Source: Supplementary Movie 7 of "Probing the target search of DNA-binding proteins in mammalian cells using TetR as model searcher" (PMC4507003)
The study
The authors use the bacterial DNA-binding protein TetR, which has no specific sites of its own in the human genome, as a model searcher in nuclei of living human U2OS osteosarcoma cells carrying an inserted array of its binding site, tetO. They follow single molecules to learn how such a protein explores the nucleus.

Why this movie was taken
It shows individual trajectories used to study how single molecules move over time. Purified TetR labelled with the dye Atto647N was microinjected into nuclei at low concentration, so each bright spot should be a single molecule; the cells are presumably without doxycycline (not stated for this movie). Widefield imaging, 5 ms exposures at 197 frames per second, 160 nm pixels. Nine panels, Trajectory 1 to 9, are each split by a dashed line: fluorescence alone on the left, the same view with the tracked path in red on the right. The scale bar length and the unit of the corner counter (0 to 998) are not stated.

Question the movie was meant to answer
How does the motion of a single TetR molecule behave along its trajectory, and does it change over time?

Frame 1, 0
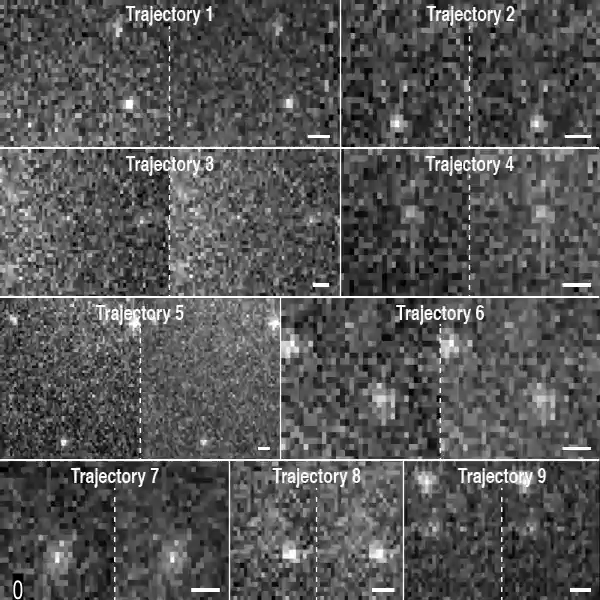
TetR, a bacterial repressor, works as a dimer that grips its operator tetO tightly and lets go when doxycycline binds. In these human nuclei its only specific sites are the inserted tetO array; everywhere else it can make only weak, sequence-independent contacts with DNA. From other work, such searchers can alternate between fast diffusion and slower, compact sampling of chromatin, as shown for p53 [PMC10575952]. The experiment asks whether one molecule keeps a single mode of motion or switches between faster and slower ones.

At this first instant, sparse Atto647N-labelled TetR appears as isolated spots over a dim, noisy background, consistent with the low dose injected. In Trajectories 2 and 8 the molecules give compact spots, so they probably moved little during the 5 ms exposure. Trajectories 1 and 5 each hold several candidates, including compact ones. Those in 4, 6 and 7 look broader or fainter, which could mean faster motion or a position out of focus. In 3 and 9 candidate molecules barely rise above background or have neighbours nearby, so the tracked one is not yet certain. The panels are magnified differently, so equal movements on the screen are not equal distances. No path has been drawn, and a single frame cannot separate bound from diffusing TetR, nor show whether any spot sits at the tetO array.

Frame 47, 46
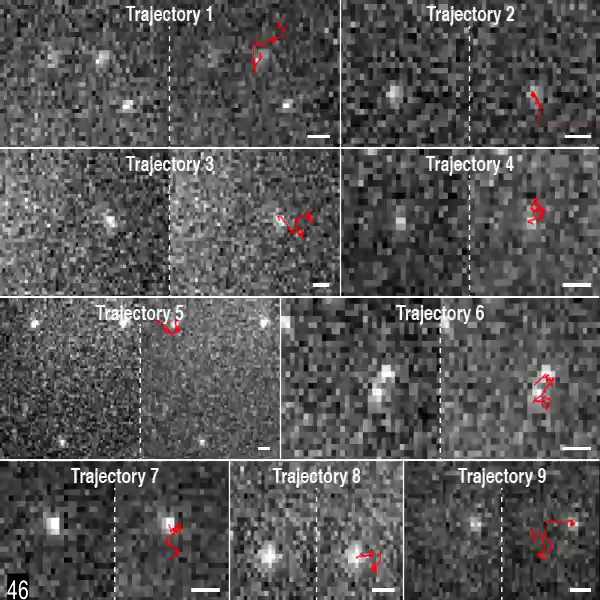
Single TetR molecules already mix rapid excursions with localized dwells, as expected if the searcher moves through nucleoplasm and is briefly held by chromatin. The clearest switch is in Trajectory 9: the molecule covers about 2 µm by clock 18, then stops abruptly and only jitters by about 0.06 µm. The tracked molecule in 2 moves about 0.8 µm by clock 10 and then also stays in place. A bright untracked molecule in 1, which stays put from the start, jitters just as little, so the two stopped molecules are immobile as far as this imaging can tell.

The other tracked molecules keep moving. Those in 3 and 5 travel almost 2 µm, although their panels are less magnified and make this look small, and the one in 1 travels over 1 µm. The molecules in 7 and 8 relocate by about 1 µm, whereas the one in 4 keeps retracing a small area.

Weak nonspecific DNA contacts probably cause the two stops; trapping in a very small chromatin pocket could look similar. The two-lobed spot in 6 may be a molecule hopping within one exposure, or two molecules.

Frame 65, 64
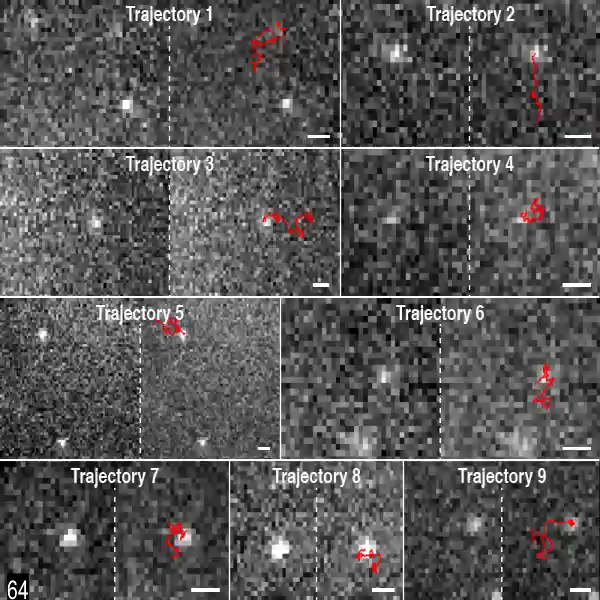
TetR's dwells now prove reversible. The molecule in Trajectory 2, immobile since about clock 10, leaves its site between 46 and 50 and keeps moving the same way for about 1.1 µm, more than its first excursion. This fits release from a weak nonspecific DNA contact or escape from a chromatin pocket. The straight path does not require directed transport, since a short random walk can look like this.

By contrast, the molecule in 9 stays at the site it reached around 18. Those in 3 and 5 keep diffusing and each gain nearly 1 µm, about as far as the released molecule in 2, while those in 7 and 8 move 0.5–0.7 µm and the one in 4 drifts slightly beyond the patch it was retracing. The molecule in 1 doubles back while becoming faint, probably through faster motion or defocus, as its untracked neighbour stays bright and fixed.

The two-lobed spot in 6 resolves into two molecules: they separate, one departs and blurs, and the tracked one lingers, so the earlier path could mix their identities.

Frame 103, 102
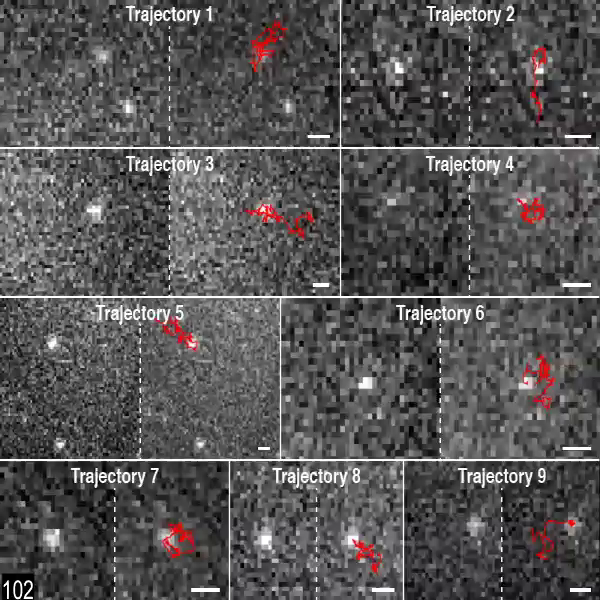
TetR keeps switching between local retention and release, and the dwells differ widely in length. The molecule in Trajectory 9 still holds the site it reached around clock 18, while a second molecule approaches from about 76, lies beside it near 96 and is gone by 102. Its stillness therefore reflects local binding or trapping rather than a generally immobile nucleoplasm. A weak DNA contact, a chromatin pocket or even a tetO site could hold it; the path alone cannot say.

The molecule in 4 now joins it: after moving to the edge of its patch, it stops there from about 86 and jitters no more than the one in 9. The one in 2 turns round and heads back along its route, which supports the random-walk reading over directed transport.

Other molecules stay mobile. The one in 6 drifts, then moves sideways by about 0.5 µm between 86 and 96; the one in 1 retraces its patch, and the one in 7 circles a small area, probably limited by surrounding chromatin, though chance returns could do the same. The one in 5 runs ahead and partly returns, with a net gain near 1 µm, the one in 3 advances, then doubles back, and only the one in 8 creeps.

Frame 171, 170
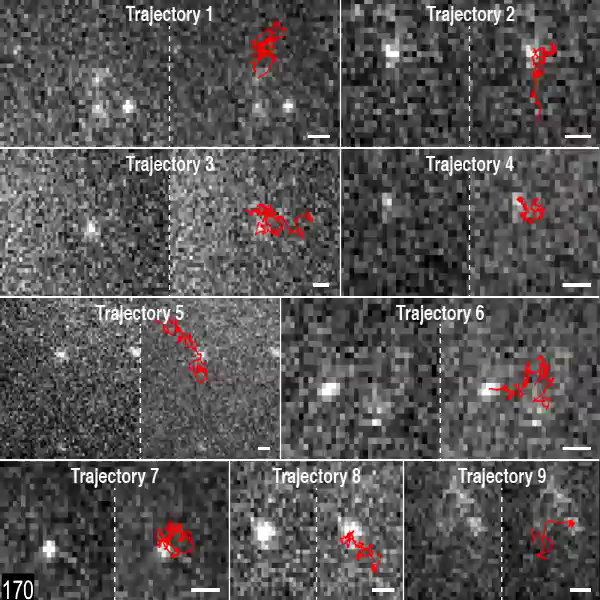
TetR continues to alternate local searching with escape, and the molecule in Trajectory 6 shows this well. It first doubles back along its route, then leaves its patch in uneven steps, with a clear further move of about 0.5 µm between 160 and 170. A second molecule, visible from about 122, approaches to within about 2 µm, wanders independently and ends up fainter. Release from successive weak DNA contacts would fit, but so would plain diffusion between chromatin obstacles.

The molecule in 4 behaves quite differently: throughout the interval it stays fixed at the edge of its patch, jittering by only about 0.05 µm. Binding, or a pocket too small to resolve, explains this better than confinement in the whole patch. The one in 7 remains mobile inside its patch, as confinement would predict.

The molecule in 5 advances about 2 µm until about 140 and then loops back, while the one in 3 retraces its neighbourhood in a wide loop. The molecule in 2 sidesteps and returns, the one in 1 pauses at about 108–130 and dips beyond its patch near the end, and the one in 8 creeps until about 120 before almost stopping.

Trajectory 9 repeats one unchanged image from about 124, so its dwell is documented only from 18 to about 122, and its true length remains unknown.

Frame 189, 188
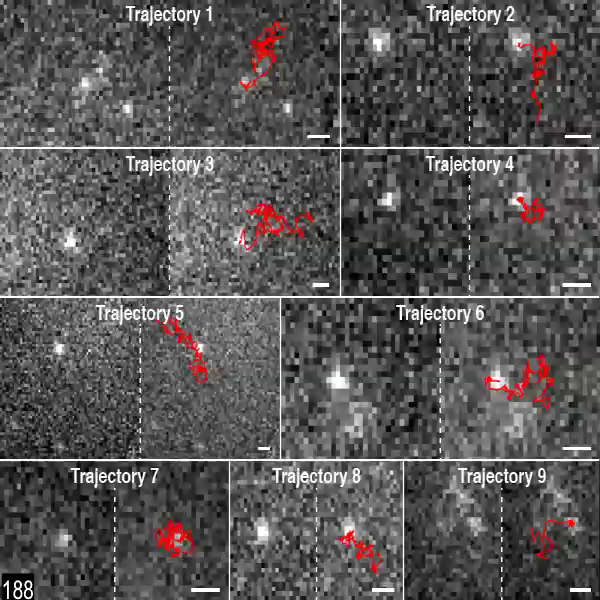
TetR settles in one nucleus while it moves on in others. The molecule in Trajectory 2 sidesteps until about clock 174 and then stops dead, jittering by only about 0.05 µm; a new weak DNA contact or a very small chromatin pocket would hold it. The one in 4 stays immobile at the edge of its patch, and the one in 8 also barely moves.

Release appears in 1, where the molecule leaves its long-retraced patch for a new spot, and this makes temporary retention likelier than a permanent barrier. Another molecule passes close by at about 170–176, so its identity is less secure there. The one in 3 moves about 1.3 µm onto new ground and stays out.

The molecule in 6 makes one more short move by about 172, pauses until about 184, then steps back about 0.35 µm by 188. Its companion wanders independently, compact near 176 but spread out by 188, so neighbouring molecules in the same nucleus can differ in mobility, or in depth of focus.

The molecule in 7 crosses its patch again without escaping, and the one in 5 shifts by only about 0.4 µm. Trajectory 9 adds no new data.

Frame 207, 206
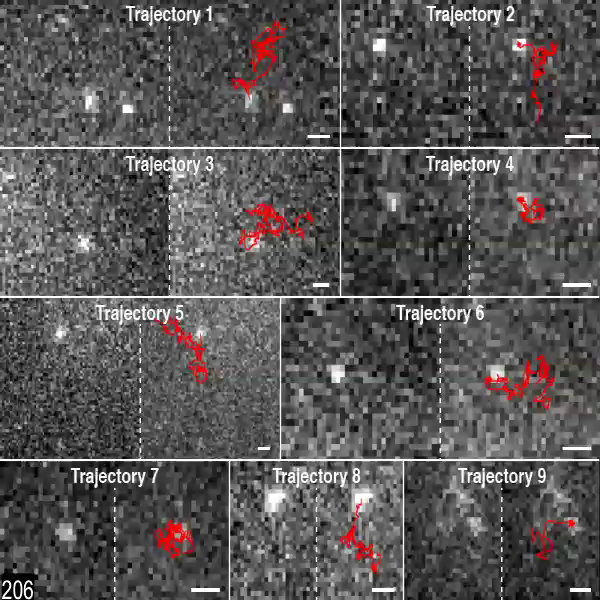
The near-stationary TetR in Trajectory 8 is released, so its stillness was temporary retention and not a permanent stop. It holds its site until about clock 194, then moves off quickly by 200 and continues more gradually in roughly the same direction through 206, about 1.2 µm in all, onto ground it had not visited. Dissociation from a weak DNA contact would explain this abrupt start, as would finding the exit from a chromatin pocket.

In Trajectory 6, the two molecules now differ clearly in mobility: the companion jumps away around 194 and has left the field by 200, while the tracked one wanders over only about 0.4 µm. Because the companion is bright when it jumps, defocus alone does not explain the difference.

The molecule in 1 sidesteps, doubles back and then moves toward its fixed neighbour. Those in 3 and 5 turn back toward earlier positions by nearly 1 µm, as random walks would. The ones in 2 and 4 remain immobile, whereas the one in 7 still moves within its patch and fades for several frames. Trajectory 9 remains frozen.

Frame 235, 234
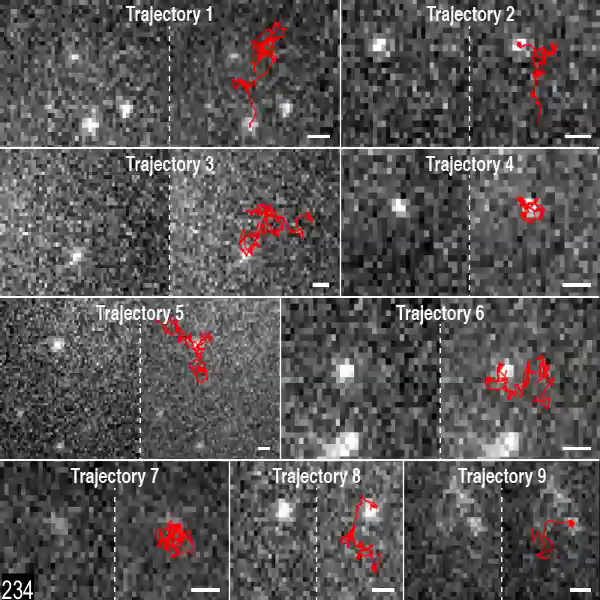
TetR released from one site is soon held at another, as expected if the search is a chain of brief stops. The molecule in Trajectory 8, freed around clock 194, turns aside at about 216 and then moves little from its new spot. The one in 1 moves past its fixed neighbour by about 212 and then holds a position through 234, jittering no more than that neighbour does. Rebinding to nonspecific DNA would explain both stops, as would entry into another chromatin pocket.

The molecule in 4 is released: after staying immobile from about 86, it leaves the edge of its patch around 212 and returns inside without going beyond it. The edge site therefore held it only for a while, and confinement within the patch remains plausible. The ones in 3 and 5 keep diffusing over about 1 µm. The one in 2 remains immobile, the one in 6 drifts slowly, and the one in 7 stays in its patch but fades intermittently, perhaps through defocus or faster motion.

In 6, a further molecule appears below the tracked one by 230 and has moved lower by 232; at 234 a bright, elongated signal there probably includes more than one molecule. Trajectory 9 remains frozen.

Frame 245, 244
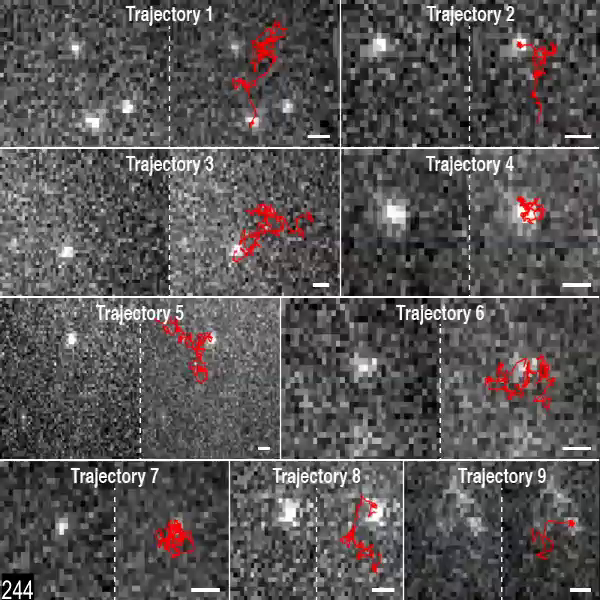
TetR in Trajectory 6 moves off again after drifting slowly since about clock 204. It starts to shift sideways at 236, is barely visible at 240, appears about 0.7 µm away by 242, then turns back slightly. The fading fits fast motion or a brief excursion out of focus between two stops, so release from a weak DNA contact or from a chromatin pocket remains possible. The elongated signal below it shrinks to one compact spot by 236, shifts by 242 and is diffuse by 244, as expected of one or two mobile molecules.

The molecule in 5 stays put until about 240, then moves about 1 µm in four counter steps to the edge of ground it explored earlier. The one in 3 extends onto new ground, then edges back. The one in 4 remains in its patch; its brighter, broader spot at 244 could reflect a second molecule overlapping it. Those in 1 and 2 stay immobile and those in 7 and 8 stay local, so dwells still outlast this interval. Trajectory 9 remains frozen.

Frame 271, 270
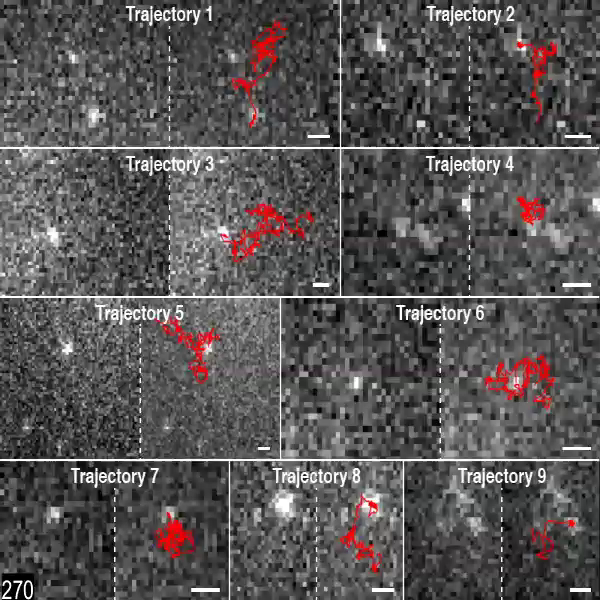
TetR in Trajectory 7 steps outside the patch it has circled since early in the movie, and stops: by clock 254 it sits just beyond one edge and from then to 270 it jitters by only about 0.05 µm. The step itself is only about 0.25 µm, but the sudden loss of motion is hard to ascribe to chance. A weak DNA contact or a very small pocket probably holds it, and if chromatin confined it before, the boundary was leaky.

The molecule in 4 reaches the lower edge of its patch only at 270, where its signal is faint and smeared, suggesting faster motion or defocus. A second molecule, separate by 248, supports my overlap explanation for 244.

The molecule in 6 moves further out until about 254, then returns about 0.7 µm by 262 and shifts again near 268–270. The one in 5 turns back toward explored ground from about 264, and the one in 3 gains another 1 µm. Those in 1 and 2 stay immobile and the one in 8 stays local. The long-fixed neighbour in 1 vanishes by 252, through photobleaching or departure. Trajectory 9 remains frozen.

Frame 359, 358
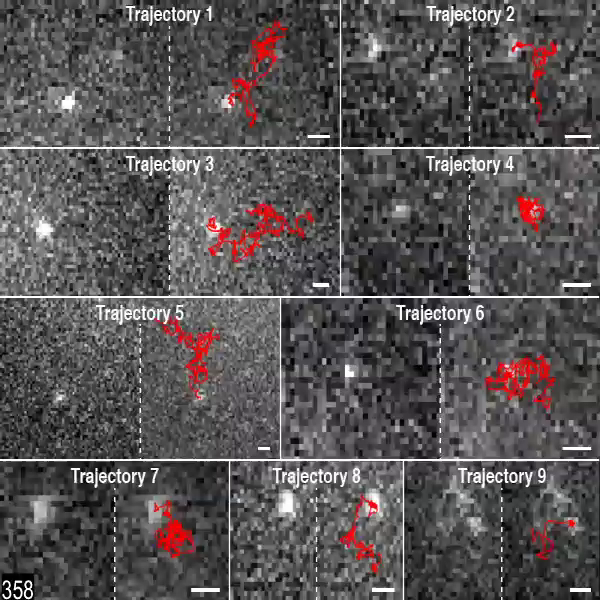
TetR arrests in one nucleus and runs far in another. The molecule in Trajectory 6, which had wandered over about 2 µm since the start, makes a last excursion around clock 298 and then stops at about 320, jittering by less than 0.1 µm through 358. The one in 5 does the opposite, running about 3 µm between about 298 and 344 across its earlier loop and onto new ground, then slowing. Binding to DNA or entry into a small pocket would stop the first; the second is probably diffusing freely.

The molecule in 7 is immobile until about 330, then moves about 0.5 µm further from its former patch by 346: another release. Its broad spot by 350 could reflect motion, defocus or a second molecule. The molecule in 1 ends its hold at about 286, then backtracks and branches sideways by about 328; a second molecule stays close from about 308 to 354, so identity there is less secure.

The molecule in 4 returns from its lower edge by 284 and then roams its patch. The one in 3 makes a detour of over 1 µm around 300–330, then lingers from about 332. The one in 2 shifts by about 0.25 µm near 340 and stops again. Trajectory 8 repeats one image from about 302, so its later stillness is not a dwell, and 9 remains frozen.

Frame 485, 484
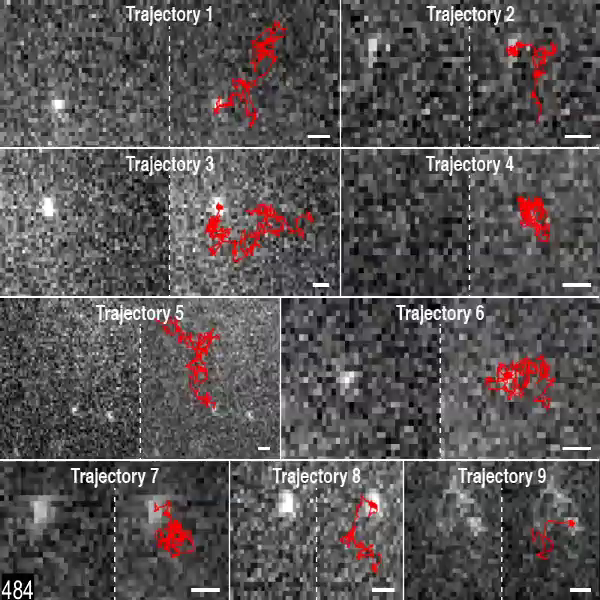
TetR in Trajectory 4 finally escapes the patch it has occupied since early in the movie, so its confinement was long but leaky. It stays inside through about clock 410, is just beyond the lower edge by 420, moves further by 442, then returns to the lower border by 464. A second molecule lies beside it at about 458–468, so its identity is uncertain there. At 484 no spot is visible: photobleaching, a dark state, defocus or departure could explain the loss, and it does not show unbinding.

The molecule in 6, by contrast, stays immobile for the whole interval at the site it reached near 320, jittering by about 0.06 µm. This is as tight as any earlier dwell, as expected of prolonged DNA contact or a very small pocket. The one in 2 also remains local, with small shifts.

Elsewhere, mobility is intermediate. The molecule in 3 works over an area about 1.5 µm long until about 450, then shifts to a new site by 464 and lingers there. The one in 5 advances well below its loop while a second molecule appears intermittently nearby. The one in 1 creeps onward.

Trajectory 7 stops updating at about 356, and 8 and 9 remain frozen.

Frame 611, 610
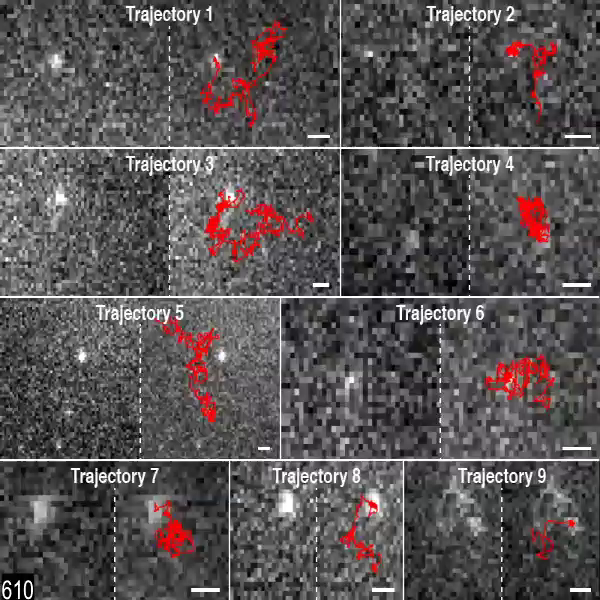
TetR that had moved only slowly can still break away much later. The molecule in Trajectory 1 drifts on until roughly clock 568, then moves about 0.9 µm onto new ground by 578 and a little further by 596, where it stops. Release from weak DNA contacts or a chromatin pocket, followed by recapture, would fit.

In Trajectory 4 a spot is back at the lower edge of the old patch by 486, so the loss at 484 lasted only an instant; a dark state, defocus or fast motion explains it better than bleaching, unless a new molecule took its place. Two spots at 522–526 keep that identity open. The path then refills the lower patch rather than opening new territory.

The molecule in 3 makes an excursion of about 1.4 µm, returns by 518, then searches an area of about 1 µm. The tracked molecule in 5 stays low while a brighter, untracked neighbour lingers and then relocates sideways between 568 and 588. The one in 6 remains immobile.

The signal in 2 weakens after about 490, through bleaching or defocus, and its panel freezes from 526; 7, 8 and 9 remain frozen.

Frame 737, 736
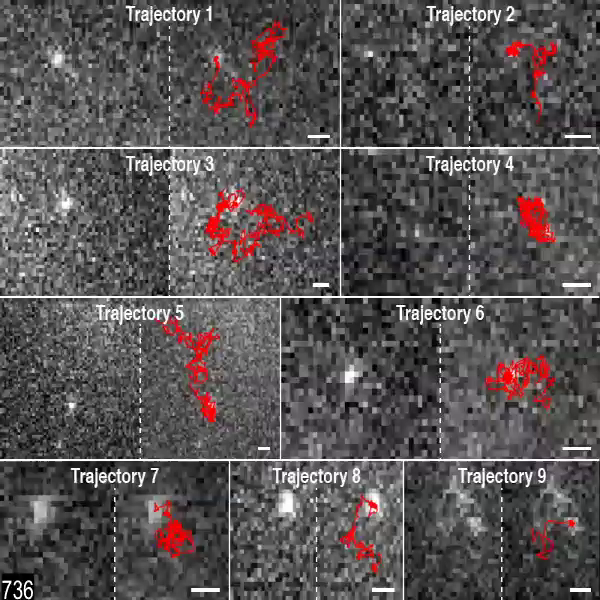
TetR in Trajectory 3 switches from wandering to a complete stop. This molecule has roamed about 6 µm of the nucleus; at about clock 620 it halts abruptly and then jitters by only about 0.06 µm through 736. Its spot stays equally bright, so neither bleaching nor defocus explains the change. The drop to apparent immobility, held for so long, is not what a random walk would give by chance, so the molecule has probably bound, or entered a pocket too small to resolve. Nothing shows that the site is tetO.

The molecule in 6 also remains immobile, apart from slow shifts of about 0.1–0.2 µm. Its signal, stretched at about 672, is compact and bright at 694 and 736, probably a change of focus or a small movement rather than a new state.

The molecule in 5 is the exception: it keeps moving over an area about 1 µm across at the bottom of its path. Its bright neighbour is gone by about 622, through photobleaching, a dark state or departure.

Trajectory 1 is still until its panel freezes at 626. Trajectory 4 edges onto slightly new ground before freezing at 632, and 2, 7, 8 and 9 remain frozen.

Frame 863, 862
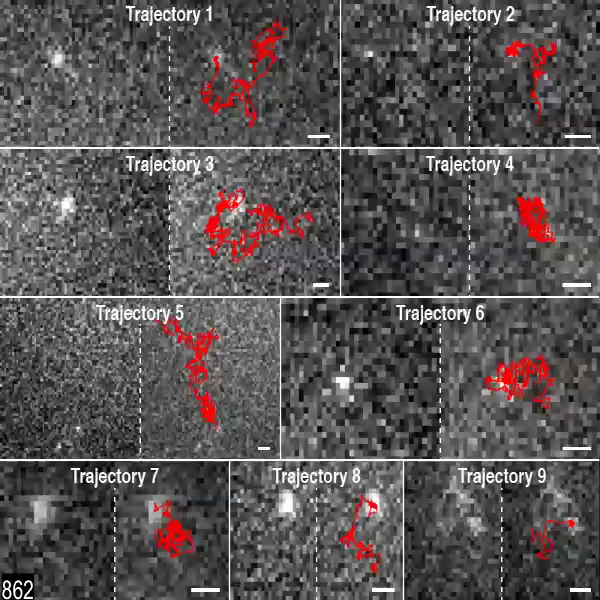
TetR remains held in two of the three trajectories that still run. The molecule in 3 stays immobile where it stopped at about clock 620, jittering by about 0.05 µm, which is no more than localization error and slow chromatin motion would produce. The one in 6 shifts back and forth by a camera pixel or two, and by 862 it lies on the outer side of its knot. Release and quick rebinding to nearby nonspecific DNA would fit these small shifts, as would wandering inside a chromatin pocket or riding on moving chromatin.

The molecule in 5 is still mobile. It wanders over about 1 µm until about 826, then moves about 1.2 µm by 862, to just beyond the lowest point of its path, where its signal is faint. So the three molecules, each in its own panel, are in clearly different states at the same late time: the two held ones do not reflect a general slowing in the movie.

Trajectories 1, 2, 4, 7, 8 and 9 remain frozen. Slow, in-focus molecules are easier to follow, so the lasting tracks may overrepresent retention.

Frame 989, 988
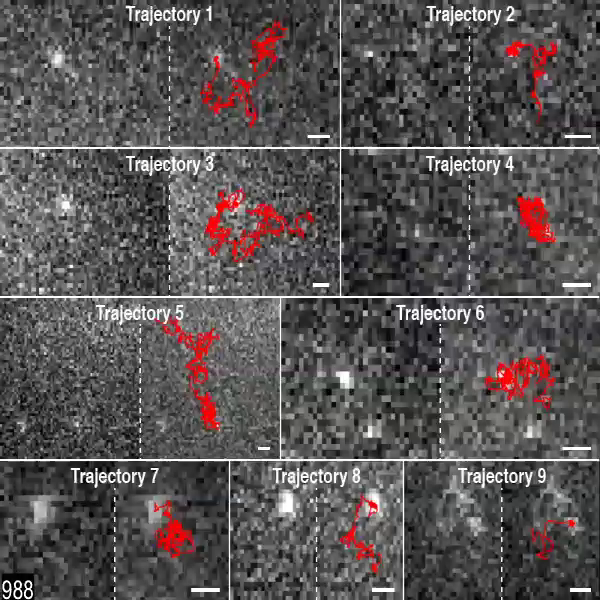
TetR shows two persistent states in the three trajectories still running. The molecules in 3 and 6 stay immobile, both jittering by only about 0.05 µm, so the one in 6 has settled again after its small shifts before 862. The molecule in 5 keeps moving: from its lowest point it travels back about 1.5 µm by 912 and returns by 988, so it roams a territory at the bottom of its path rather than being held at a point. DNA contacts or very small pockets probably hold 3 and 6, while 5 may be diffusing in a larger space limited by chromatin, or returning by chance.

Other molecules still come and go nearby. One enters below the tracked molecule in 6 from about 976, and another shows briefly below the path in 5 near 940–946, so both nuclei still contain mobile TetR, or molecules moving in and out of focus.

Near the end of the movie, the paths support heterogeneous motion over time, with immobile holds, local searching and release, but they cannot separate binding from trapping in a pocket too small to resolve. The other six trajectories remain frozen.

